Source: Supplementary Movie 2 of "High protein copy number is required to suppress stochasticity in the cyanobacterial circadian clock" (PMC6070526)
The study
The authors replace the native kai clock genes of the cyanobacterium Synechococcus elongatus PCC 7942 with inducible copies, so that the amount of KaiA, KaiB and KaiC per cell can be set, and follow the clock in single cells. Theophylline acts on riboswitches controlling translation of all three kai genes; IPTG controls transcription of kaiA.

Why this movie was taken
It shows the tunable strain with 1 µM IPTG and 370 µM theophylline, the highest of three theophylline doses filmed (the others are 92 and 23 µM); another movie shows wild type. Cells had two 12 h:12 h light/dark cycles, then grew under an agar pad at 30 °C in continuous light. Yellow is EYFP-SsrA made from the kaiBC promoter, the reporter of clock state. Single panel, widefield fluorescence, 100x objective. Fields were imaged about once an hour; the printed clock runs from 0 to 145 h. Scale bar 5 µm.

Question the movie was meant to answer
How does the reporter signal behave over time in individual cells and across the growing microcolony at this inducer dose?

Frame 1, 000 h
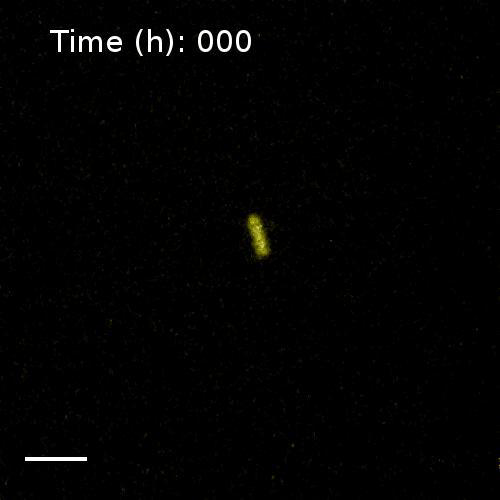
The system is a single rod-shaped *Synechococcus elongatus* cell carrying a clock built from three proteins. In the known mechanism, KaiA stimulates KaiC hexamers to autophosphorylate. Phosphorylated KaiC then recruits KaiB, which sequesters KaiA and lets KaiC dephosphorylate, giving a cycle of about 24 h. SasA and CikA read KaiC's state and pass it to the transcription factor RpaA, which drives rhythmic promoters such as kaiBC. The reporter, EYFP-SsrA, is tagged for proteolysis, so its level should follow recent kaiBC promoter activity rather than accumulate.

Here theophylline sets translation of all three Kai proteins and IPTG sets kaiA transcription. With few copies, random reaction events and uneven partitioning at division should make the phase drift; with many, they should average out. At this highest filmed dose, the test is whether descendants of one cell keep a coherent rhythm without light cues.

At 0 h, a lone founder about 3.5 µm long, with no obvious constriction, contains clear reporter throughout its cytoplasm, so the kaiBC promoter has recently been active. The preceding light/dark cycles have probably set its phase, but one time point cannot show whether expression is rising or falling, or whether the clock is oscillating.

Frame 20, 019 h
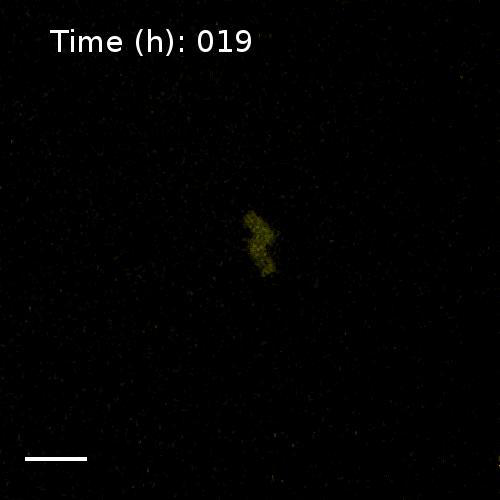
The clock output has swung from high to low while the founder grew and divided. EYFP stays high, perhaps rising slightly, through about 6 h, then declines steadily from 10 h to a dim level at 19 h. The cell lengthens only about 1.6-fold, from 3.5 to nearly 6 µm by 16 h, so dilution by growth probably explains only part of the loss. The kaiBC promoter has probably been turned down while proteolysis of the SsrA-tagged reporter clears what remains. In the known mechanism, this would fit KaiB–KaiC complexes engaging CikA, which promotes RpaA dephosphorylation.

A slight bend at mid-cell at 16 h precedes two offset, kinked rods at 19 h, so division fell between these times and the daughters have begun to slip past each other as they grow under the pad. Both are similarly dim, as expected if they inherited the same clock phase. A single decline does not prove oscillation; recovery of the signal would.

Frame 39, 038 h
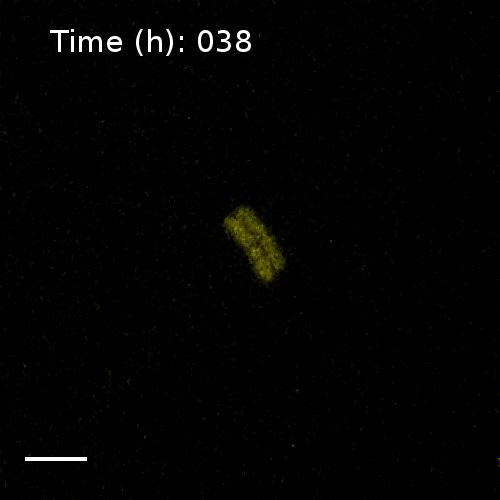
The clock has completed a cycle of output in constant light: the kaiBC promoter came back on and is now turning down again. Both daughters stay dim until about 22 h. EYFP then recovers through 25–28 h, is strongest near 32 h and fades by 38 h. Because the daughters grow throughout, the rise needs synthesis to outpace both dilution and proteolysis of EYFP-SsrA. In the known mechanism, SasA stimulated by KaiC raises phosphorylated RpaA, which activates kaiBC; CikA later reverses this.

With the earlier high near 0–6 h, the spacing is roughly 26–32 h, compatible with a circadian rhythm but too coarse to give a period. The recovery argues against simple loss of expression or bleaching.

The sisters brighten and fade together, so the division before 19 h has not visibly separated their phases. They slide from end to end into a side-by-side pair and elongate from about 3 to 5 µm each, with no further division evident.

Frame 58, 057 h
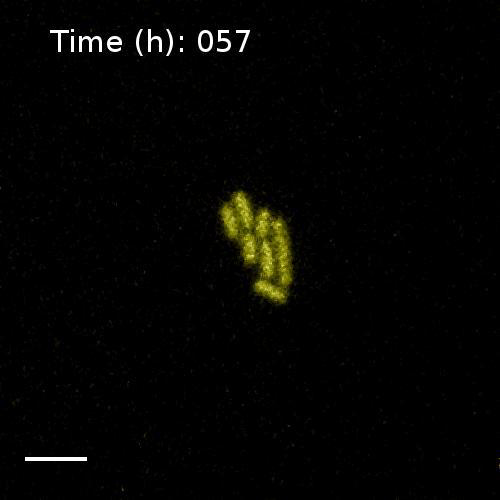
The clock completes another output cycle, and it does so across a lineage that has grown from two cells to about seven. EYFP keeps falling after 38 h, is lowest around 44–48 h, recovers by 51 h and rises steeply to 57 h, so the kaiBC promoter has switched back on. The troughs, near 19–22 h and 44–48 h, lie roughly 22–29 h apart, which strengthens the case for a self-sustained circadian rhythm.

Both sisters appear to divide by 41 h, when a gap crosses the middle of the pair. More divisions separate short rods between 48 and 54 h; one cell in the outer row stays long, and another is pushed across the end of the cluster.

All these relatives brighten together with only modest differences, so partitioning at division has not visibly scattered their phases. That is expected if Kai copy number is high enough to average out molecular noise, though few generations have passed and close kin start out synchronized.

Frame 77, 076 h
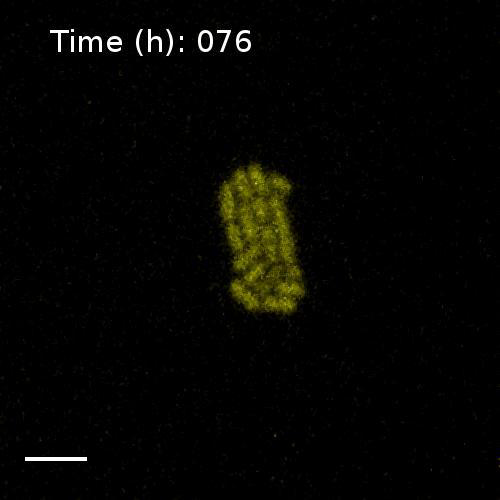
The clock drives a third fall in output and begins the next rise, still in step across a colony that has roughly doubled in area. EYFP is strongest around 57 h, fades through 60–66 h, bottoms out near 69–71 h, edges up at 73 h and clearly recovers by 76 h. This peak follows the one near 32 h by about 25 h, and the trough follows the last, near 46 h, by about 24–25 h, so a near-daily rhythm is persisting without light cues while Kai proteins are continually diluted and replaced.

Small differences now appear between relatives. A central short rod stays brighter at 60–63 h while the long outer row dims, and at 73 h a cell at the far end brightens slightly early. These may be slight phase offsets or just unequal expression, and they remain much smaller than the shared swing.

The cells keep growing through the trough, packing into aligned files, with oblique rods crowding one end by 76 h.

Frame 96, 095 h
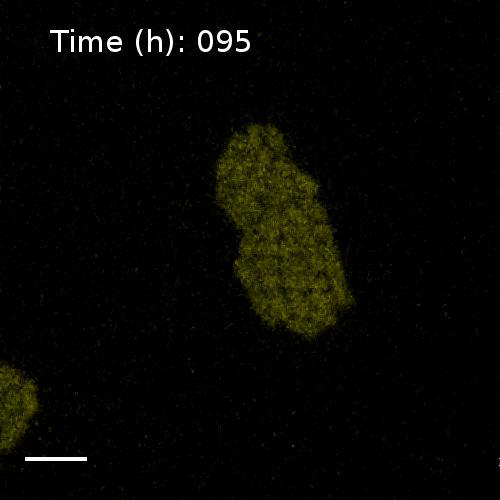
The clock has carried the lineage through a fourth output peak and back to a trough, still largely as one population. EYFP climbs from 76 h to its strongest near 82 h, is already falling by 86 h and is dim throughout by 92–95 h. The peak comes about 25 h after the one near 57 h, matching the previous interval, so the period looks steady at this inducer dose.

The colony roughly doubles in area over these 19 h, so the steeper fall after 82 h probably reflects kaiBC promoter shutdown plus proteolysis of EYFP-SsrA, with dilution contributing.

Cells at one end dim first, while long central rods and some rods at the opposite end stay brighter at 86–89 h. Those neighbours may share a small, inherited phase lag, or simply differ in expression; by 92 h the difference has nearly gone.

A neighbouring colony, probably from another founder, grows into the field by 89 h and is also dim, compatible with a similar phase set by the earlier light/dark cycles.

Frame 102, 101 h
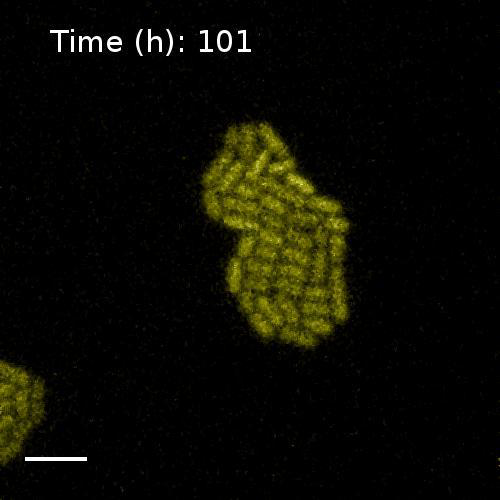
The clock is switching the kaiBC promoter back on for another cycle, now across several dozen descendants. EYFP is lowest near 94–95 h, edges up by 97–98 h, then climbs clearly from 99 to 101 h. The colony gains about a fifth in area over these six hours, so reporter synthesis must be outrunning both dilution and proteolysis. Clear recovery came by 51 h and 76 h before, so this one, at 99–100 h, keeps the roughly 24–25 h spacing.

Some oblique rods brighten first, at the end of the colony that dimmed first in the last cycle: one stands out faintly by 96–98 h, and its neighbours lead the aligned files by perhaps an hour. Leading in both the fall and the rise favours a small inherited phase advance over stronger expression, although a local condition at that end is not excluded. The files follow quickly, so any phase spread remains small relative to the cycle.

The neighbouring colony is still at its own minimum near 97 h and brightens clearly only at 100–101 h, so it runs one to three hours later. That closeness in two separate colonies probably reflects shared entrainment followed by similar free-running periods.

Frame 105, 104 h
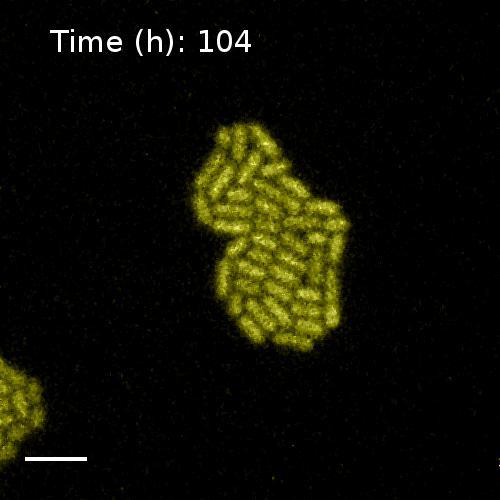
The clock is now in the steep part of its rise, with kaiBC promoter activity climbing in nearly every descendant. EYFP increases at each hour from 101 to 104 h while the colony's area grows by only about 7%, so reporter synthesis exceeds loss by a wide margin. In the known mechanism, this phase reflects accumulating phosphorylated RpaA.

The rise also evens out. At 101–102 h, the oblique rods and several edge cells are brighter than the interior of the aligned files; by 104 h most interior rods have caught up. This favours a small timing lead over a lasting difference in expression. One lengthwise rod just inside an outer row stays dimmer than its neighbours, perhaps from a slight lag or weaker expression.

The neighbouring colony brightens too, one to two hours behind, so both populations remain close in phase after more than four days without light cues.

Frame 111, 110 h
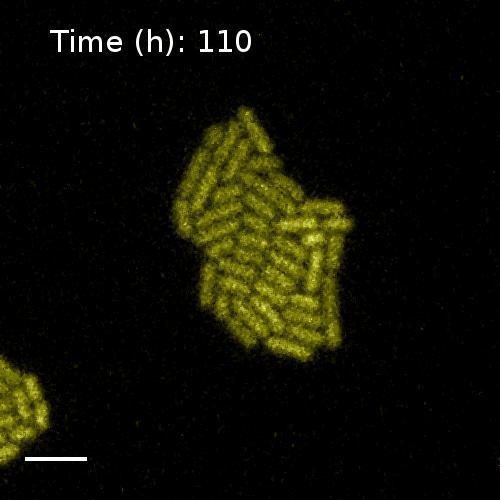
The clock passes its fifth output peak and turns the kaiBC promoter down again, and cells now reveal their individual timing. EYFP is strongest around 106–107 h, about 25 h after the peak near 82 h, then falls through 108–110 h as proteolysis, with some dilution, outpaces synthesis.

The lengthwise rod just inside the outer row, dim at 104 h, keeps brightening to about 108–109 h and at 110 h outshines most relatives. This argues against my earlier alternative of weak expression and favours a phase lag of perhaps two to three hours. The short rod and crosswise rod beside it also stay bright, so the lag may be inherited or reflect a shared local condition. The oblique rods that led the rise are among the first to dim, as a phase lead predicts.

The neighbouring colony, dimmer at 104 h, is now the brighter of the two, so it probably runs slightly later. Meanwhile, rods elongate and fill the notch in the colony's side.

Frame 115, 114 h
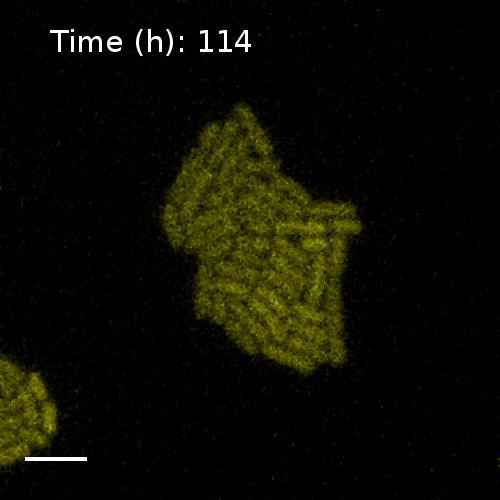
The clock holds the kaiBC promoter down, and nearly every cell is now clearing its reporter. EYFP falls each hour from 110 to 114 h, while the colony's area grows by only something like 10–15%. Dilution therefore accounts for a minor share, and proteolysis of EYFP-SsrA with little new synthesis probably does most of the work. Seven to eight hours after the peak, the signal is low but perhaps not yet at its trough, much as in the previous cycle.

The late group keeps its order: the crosswise rods, the short rod below them and the lengthwise rod all still stand out at 114 h, though each has dimmed steadily. Their delayed decline supports a small phase lag, though higher peak expression could also prolong it. The cells at the far end dim earliest, and the neighbouring colony stays brighter, consistent with its slightly later phase. Individual cells become harder to separate as the reporter weakens, so finer timing differences are uncertain.

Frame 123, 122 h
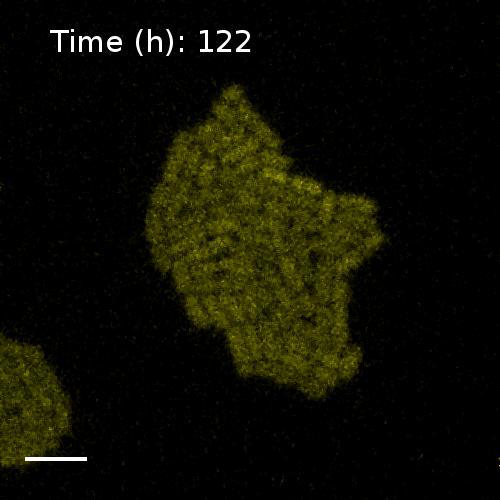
The clock carries the lineage through its next trough, and the first cells are now turning the kaiBC promoter back on. EYFP keeps fading from 114 h and is lowest around 118–120 h, roughly 25 h after the trough near 94 h. The late group loses its distinction by about 118 h, which supports a delayed shutdown rather than lastingly stronger expression. Relatives look most alike here, but at a trough a small phase spread is hidden because every promoter is nearly off.

A few rods along the concave margin away from the neighbouring colony, the notch between the upper end and a side lobe, brighten first, faintly at 121 h and clearly at 122 h, with the rest barely above trough. They probably run slightly ahead, although stronger expression or an edge effect is possible until their peak is seen.

The colony gains perhaps a third in area, so dilution contributes more to this slow decline than in earlier, shorter intervals. The neighbouring colony loses its earlier excess because it is only now reaching its minimum, at 121–122 h, while this colony has already begun to rise; it therefore runs about two hours late.

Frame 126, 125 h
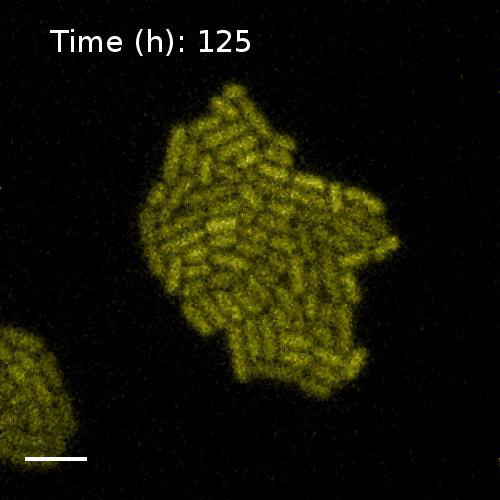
The clock is starting a sixth rise, and descendants are switching the kaiBC promoter back on over a spread of perhaps a few hours. EYFP increases at each hour from 122 to 125 h while the colony gains only about 10% in area, so synthesis again outruns proteolysis and dilution. General recovery, clear by 124–125 h, follows the one at 99–100 h by about 25 h.

The rods along the notched edge keep their lead; the cells there also rose and shut down about an hour early in the previous cycle, so this is probably a phase lead rather than stronger expression. An interior rod in the aligned files also stands out from 123 h and is among the brightest by 125 h, so being at the edge cannot be the whole explanation. Interior rods of the side lobe lag behind the rods bordering it. They lie where the late group of 110–114 h has moved with growth, so the lag has probably been inherited.

The neighbouring colony rises more weakly, supporting its slightly later phase.

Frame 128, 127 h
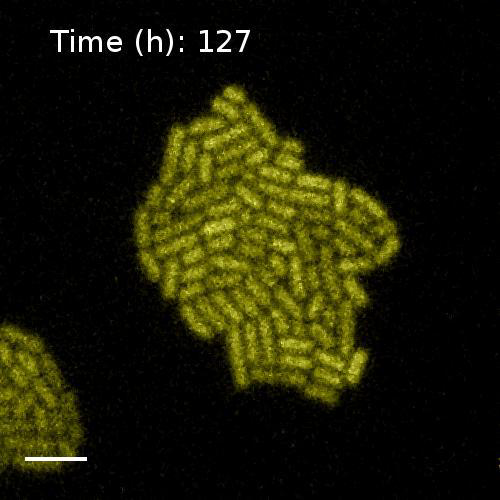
The clock is well into its sixth rise, and most descendants now express from the kaiBC promoter. EYFP climbs through 126 h and again at 127 h while the colony gains only about 5% in area, so reporter synthesis clearly outpaces loss. The rise is at about the stage seen at 102–103 h, in keeping with the roughly 25 h period.

The early interior rod remains among the brightest, but many neighbours in the aligned files are closing on it, which favours a timing lead over lastingly stronger expression. A patch near the colony centre and some rods at the base of the side lobe still trail, probably by a small phase lag. Cell outlines stand out more at 127 h because reporter now fills the cells well above the dim background between them.

The neighbouring colony also brightens but stays somewhat dimmer, as its slight lag predicts. Between 126 and 127 h, a rod jutting from the side lobe swings flush with its margin, probably pushed by growing neighbours.

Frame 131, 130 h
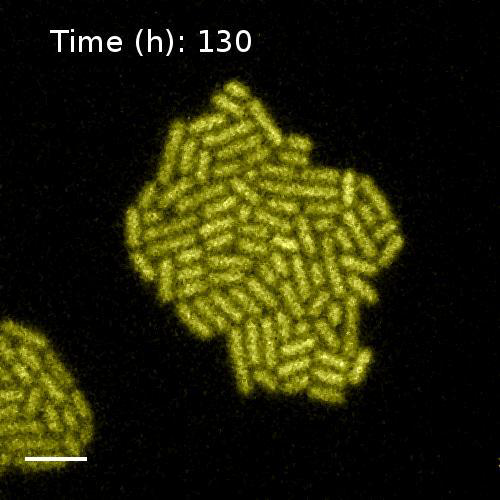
The clock is bringing this sixth rise to its peak, and most descendants now run at similar, high kaiBC output. EYFP still climbs from 127 to 130 h, each hour by less, while the colony gains about 8% in area, so synthesis continues to outrun proteolysis and dilution, though by a shrinking margin. Previous peaks put the next maximum near 131 h, so a slowing rise at 130 h fits the 24–25 h period.

The trailing rods between the colony centre and the side lobe, barely distinct at 127–128 h, have largely caught up by 130 h. The early interior rod peaks at about 128–129 h and no longer stands far above its neighbours. Both changes favour a small spread in timing. A short central rod stands out from 127–128 h and is among the brightest at 130 h; stronger expression or a different phase could explain it, and its decline should help distinguish them.

The neighbouring colony rises too but is still dimmer, as a lag of about two hours predicts.

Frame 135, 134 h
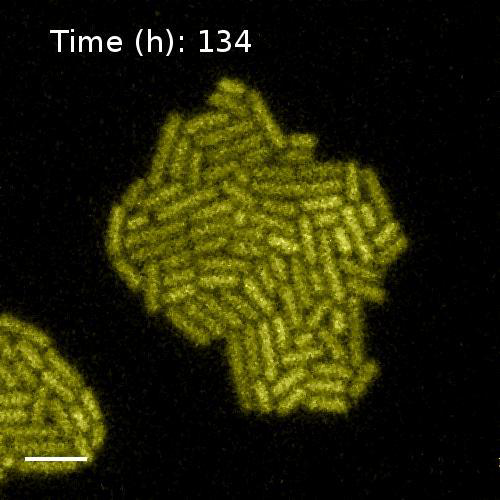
The clock passes its sixth output peak and starts shutting the kaiBC promoter down, so descendants' different timings show again. EYFP is highest around 130–131 h, about 24–25 h after the peak near 106 h, then falls visibly through 133 and 134 h. The colony gains only something like 15% in area, so proteolysis of EYFP-SsrA probably does much of the clearing, with dilution contributing.

Shutdown is regional. The aligned files on the side facing the neighbouring colony, and the rods bordering the notch, dim first, while many rods in the opposite half and several in the lower lobe stay bright. The notch rods also led the rise and the side-lobe rods trailed it, so these patches of relatives probably carry inherited phase differences of perhaps one to two hours either way, though shared local conditions could contribute.

The short central rod was bright before the peak, reached its own maximum with the colony near 131 h and still stands out at 134 h, which favours stronger expression over a simple lag. The neighbouring colony peaks only near 132 h and so has barely begun to decline, consistent with its slightly later phase.

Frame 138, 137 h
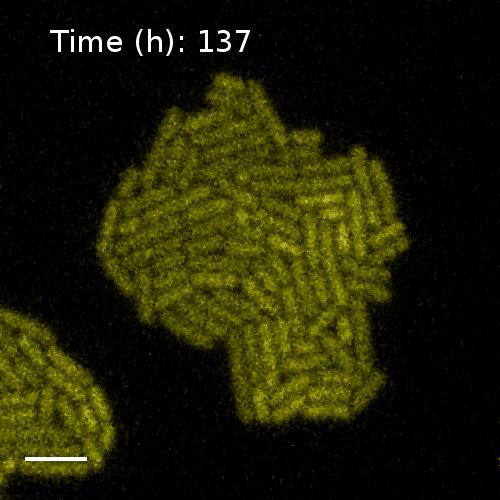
The clock is now holding the kaiBC promoter down across the whole lineage, and the late cells are joining the shutdown. EYFP falls at each hour from 134 to 137 h while the colony gains about 10% in area, so proteolysis of EYFP-SsrA with little new synthesis probably still does most of the clearing. Six to seven hours after the peak near 130–131 h, the decline is at about the stage seen at 112 h, in keeping with the roughly 25 h period.

The lower lobe's bright rods fade nearly into their neighbours by 137 h, as a modest phase lag predicts. A short upright rod and a few crosswise rods in the half away from the neighbouring colony stay brightest, so they probably run latest, though higher expression could also prolong their signal. The short central rod dims along with the colony but still stands clearly above the cells around it, which fits stronger expression without a large lag. Contrast between cells shrinks as the reporter weakens.

The neighbouring colony also dims but remains slightly brighter, supporting its slight lag.

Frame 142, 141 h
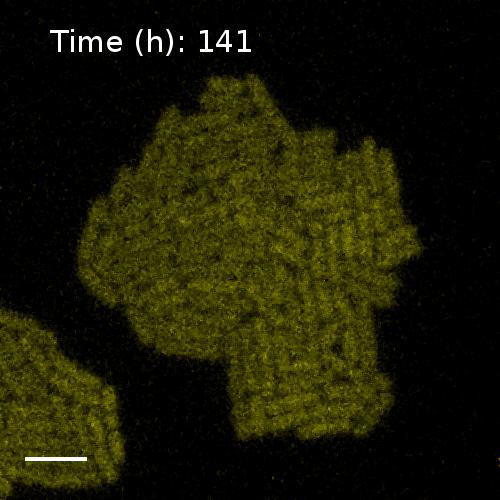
The clock is carrying the lineage toward its sixth trough, and the late cells now finish shutting the kaiBC promoter down. EYFP falls at each hour from 137 to 141 h while the colony gains roughly 15% in area, so dilution contributes, but proteolysis with little new synthesis probably remains the larger loss. At 141 h, ten hours after the peak, the signal is low, and the roughly 25 h period puts the minimum near 143–145 h.

The short upright rod and crosswise rods that ran late still stand out at 138–139 h, then fade almost into their neighbours by 141 h. Their delayed but complete decline favours a phase lag of about two hours over lastingly high expression, although weak signal also hides differences. Their half of the colony stays marginally brighter.

The neighbouring colony dims nearly as far, so its lag remains small. Growing files push the facing margin outward, most noticeably between 139 and 140 h, filling in beside the lower lobe.

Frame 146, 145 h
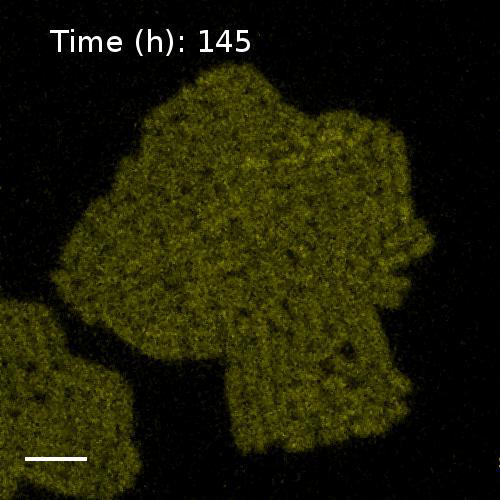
The clock brings the lineage to its sixth trough, and the first few cells appear to be turning the kaiBC promoter on again as the movie ends. EYFP dims slightly further after 141 h and is lowest around 143–144 h, about 25 h after the 118–120 h trough. The late upright rods are still faintly distinct at 142 h and then merge with their neighbours, completing their delayed shutdown.

At 145 h a few rods just inside the notched margin brighten while the rest stay near trough. Rods along that edge also led at 121–122 h, so these are probably relatives keeping an inherited phase lead, though one frame cannot exclude a local effect.

The colony gains perhaps 15% in area, filling gaps in its margin. Over six days without light cues, its cells keep a roughly 25 h rhythm with a spread of only a few hours, as expected if ample Kai proteins average out molecular noise; the lower doses are needed to test that.

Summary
Each cell carries a KaiA–KaiB–KaiC clock. In the known mechanism, cyclic KaiC phosphorylation acts through SasA, CikA and RpaA to switch the kaiBC promoter on and off [PMC7205874], and proteolysis of EYFP-SsrA lets the reporter follow that switching. Here the inducers set Kai protein synthesis.

The founder has high reporter until about 6 h, then dims to a trough near 19–22 h. Output peaks again near 32, 57, 81–82, 106 and 130–131 h, with troughs near 46, 70, 94, 119 and 144 h, giving a free-running period of about 24.5 h. Meanwhile the founder divides between 16 and 19 h, the lineage reaches about seven cells by 57 h, and it later forms a densely packed microcolony. Relatives stay largely in step, although from about 60 h, and more clearly after 86 h, some cells or patches lead or trail by one to two hours. The final frame shows a broadly dim colony with a few rods apparently beginning another rise.

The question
At this dose, the reporter oscillates with a period of about 24.5 h through five peaks after the initial high, and the microcolony stays coherent. The movie answers this clearly for the colony: compare the trough-to-rise transition at 76 h, falling output at 114 h, near-peak at 130 h and trough at 145 h. Peaks do not damp; peaks and troughs both creep upward, and peak output stays a little over twice trough output. The colony's margin stays sharp throughout, so the loss of cell outlines at each trough reflects weak reporter over a steady background rather than defocus. For individual cells the answer is partial: most parts of the colony pass mid-rise or mid-fall within three to four hours of each other, but crowding prevents tracking every lineage.

The companion movies support a dose effect, with one colony for each. Wild type repeats every 24–25 h and stays as coherent as this strain. At 92 µM theophylline the colony cycles roughly every 30 h and, after about 100 h, bright and dark patches coexist. At 23 µM neighbouring cells differ strongly by about 45 h, and the colony as a whole barely oscillates by the end. This fits the idea that ample Kai proteins average out molecular noise, although the movies do not measure copy number.

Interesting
First, phase differences form patches that travel with the cells. Rods along the notched margin lead at 121–122 h, shut down early at 134 h and brighten first again at 145 h, while a group in the side lobe finishes late at both 110–114 and 138–139 h. The pattern of early and late regions correlates from one cycle to the next when followed with colony growth, which favours inherited offsets, though relatives also share local conditions. Confidence is fairly high in the patches, moderate in inheritance. In other single-cell work, clock phase passes accurately across divisions [PMC12000584]. Full lineage tracking could test whether phase similarity follows kinship better than distance.

Second, the neighbouring colony trails by about two hours from 97 h onward without drifting further away. Similar periods after shared entrainment are the simplest explanation; coupling is unlikely but not excluded. Confidence is moderate. Compare many isolated colony pairs, or founders entrained to opposite phases.

Third, the colony's area doubles about every 20–21 h, yet output repeats every 24.5 h. The wild-type colony grows more slowly, doubling in roughly 23–27 h, with nearly the same period. The clock therefore probably does not simply follow growth, although clock control of division, known from other work [PMC6275512], remains possible here. Confidence is moderate because area is approximate and there is one colony per condition. Vary light to change growth rate, then measure period and division phase.

